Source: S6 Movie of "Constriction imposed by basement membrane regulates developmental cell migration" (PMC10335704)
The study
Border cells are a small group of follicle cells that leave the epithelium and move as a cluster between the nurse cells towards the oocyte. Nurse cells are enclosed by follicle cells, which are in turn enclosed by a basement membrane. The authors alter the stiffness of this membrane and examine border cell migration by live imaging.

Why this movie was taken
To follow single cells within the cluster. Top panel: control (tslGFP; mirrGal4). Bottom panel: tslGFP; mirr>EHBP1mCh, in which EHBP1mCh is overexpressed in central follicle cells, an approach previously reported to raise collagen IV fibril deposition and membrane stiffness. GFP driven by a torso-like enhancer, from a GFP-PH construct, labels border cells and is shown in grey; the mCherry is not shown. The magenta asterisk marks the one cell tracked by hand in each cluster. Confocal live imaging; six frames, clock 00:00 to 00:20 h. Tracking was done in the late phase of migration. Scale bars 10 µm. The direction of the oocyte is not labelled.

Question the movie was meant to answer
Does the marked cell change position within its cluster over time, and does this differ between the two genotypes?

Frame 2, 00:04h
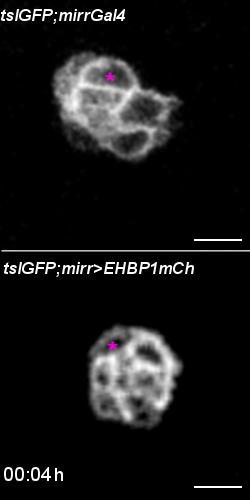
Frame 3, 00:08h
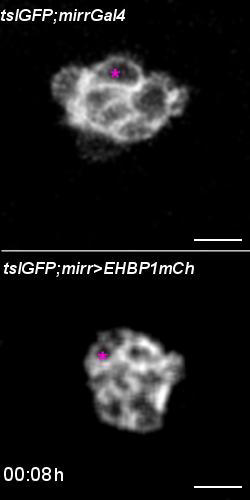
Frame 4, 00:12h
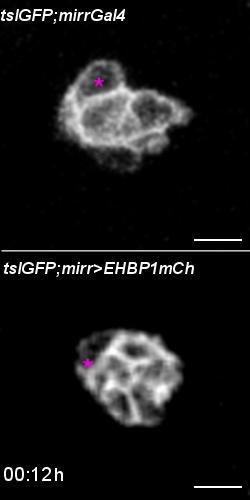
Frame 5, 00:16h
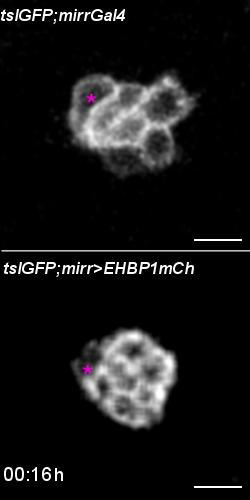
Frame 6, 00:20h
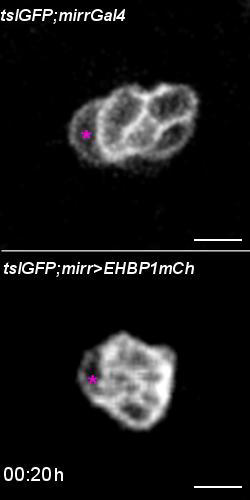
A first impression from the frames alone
The control rim may turn around an inner core that barely rotates. From 00:08 to 00:20 the marked cell's inner contact swings from nearly level to nearly upright. An oblique contact between the inner profiles, visible at 00:08, 00:16 and 00:20, keeps a broadly similar slant. If the inner profiles include the polar cells, which is known to be their usual position but is not labelled here, the motile cells may circulate around a core held in orientation. The notes distinguish rotation from sliding but do not use the core as an internal reference. Sliding against the core would require turnover of border cell-polar cell adhesions, whereas rolling would not.

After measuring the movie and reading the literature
Marked cell turned; a fixed core is unproven
In one fly egg chamber the marked border cell swings about 90 degrees around its cluster while a slanted inner border keeps a similar tilt in three of four frames, but that border cannot be followed as one object, and a published 3D study found that the central cells generally turn with the cluster.

The test that would settle this cannot be run: polar cells are unlabelled, there is no depth information, and only one cluster shows readable inner contacts. What follows is one control cluster in four frames.

Border cells travel as a small cluster around a central pair of polar cells, and late in migration the cluster tumbles. The first reader proposed that the outer cells turn while the core keeps its orientation.

The numbers behind that impression are partly right. From 00:08 to 00:20 the marked cell's inner contact swings about 90°, and the cell moves 98±15° round the cluster centre. An oblique contact deeper in the cluster measures 37°, 37° and 53° in three of the four frames, a change of only about 16°. That similarity counts in the first reader's favour.

But nothing shows that it is one contact. At 00:12 no clean equivalent exists: the strongest core ridge is about half as strong as in the other frames and points elsewhere. The profile above the contact is mostly enclosed at 00:08 (7-19 of 72 rays reach background across a single edge) and scores like an outer cell at 00:16 and 00:20 (24-35 rays; known outer cells 25-48). Polar cells are reported to sit at the centre without touching nurse cells, so the later contact is probably not the polar-polar one. That is inference: the ray count depends on threshold, the lower profile is ambiguous, and overlap in a projection could mislead.

Nor does the rim turn as one. Two other rim cells moved the same way but less, 27±12° and 42±13°. Uneven tumbling about a tilted axis, neighbour exchange, or both would do this. Core rotation itself could not be measured: the correlation method passes its synthetic control but is erratic on the real core. S4 and S5 do not resolve inner contacts.

The source paper scores rotation from one hand-tracked cell and plots yes or no, in Fig 3 and S7 Fig D; I found no rim-core comparison there, in the text passages or in the three reviewer files.

The question has been asked with the right tools. PMC5382290 measured the polar axis in 3D and found that it generally turns with the cluster in rotating mode, while single border cells can slide over polar cells and exchange neighbours.

Conclusion: the marked cell's turning is real and already in the source paper. A still core is not shown, and the published general answer is the opposite. I put about 5% on a real exception in this cluster.

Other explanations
1. Border cells circulate round a polar-cell core held in orientation (about 6%). For: 90° against 16°; sliding of individual border cells over polar cells is published. Against: no polar marker, contact missing at 00:12, outer-like profile beside it later, and 3D data in which the polar axis generally turns in rotating mode. 
2. Mainly neighbour exchange: the marked cell slides while the rest turns modestly, 27-42° (about 20%). For: unequal angles; a profile appears at the outline between the marked and front cells by 00:16; published exchange takes about 10 min. If so the core's 16° could be a genuine modest turn. Against: 2D frames 4 min apart cannot exclude turning out of the plane. 
3. Rigid whole-cluster rotation in the image plane (under 5%): against, the angle spread. Rotation about a tilted axis stays possible within the best explanation. 
4. Splice or display artefact (under 3%): against, distinct frames and stable brightness.

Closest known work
PMC5382290 (opened; Nat Commun 2017). It asks this exact question: do polar cells rotate with the border cells, or keep their orientation while border cells slide over them? With a polar axis measured in 3D, it reports that the axis generally rotates with the cluster in rotating mode and is stable in running mode, and that single border cells can slide along polar cells and exchange neighbours. Same: tissue, question, behaviour. Differs: labelled, segmented, 3D, many time points. What is left as new: nothing shown; only the possibility of an exception in one cluster. 
PMC8129793 (not opened, search hit): abstract reports tumbling after nonstop loss. No other hit addressed rim versus core.

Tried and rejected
Core-disc correlation: passes the synthetic control but erratic on real steps, so not used for or against a still core. Sector-by-sector correlation: shifts of opposite sign in neighbouring sectors. Watershed: heavily over-segmented, discarded for line profiles and rays. S5 and S4: inner contacts not resolved. EHBP1mCh panel: asterisk turned 112°→179° over the clip, but its inner contacts could not be followed, so it neither repeats nor refutes the claim. Measurements against my own reading: similar slant in 3 of 4 frames, and outline-ray counts that are threshold-dependent and ambiguous for the lower profile.

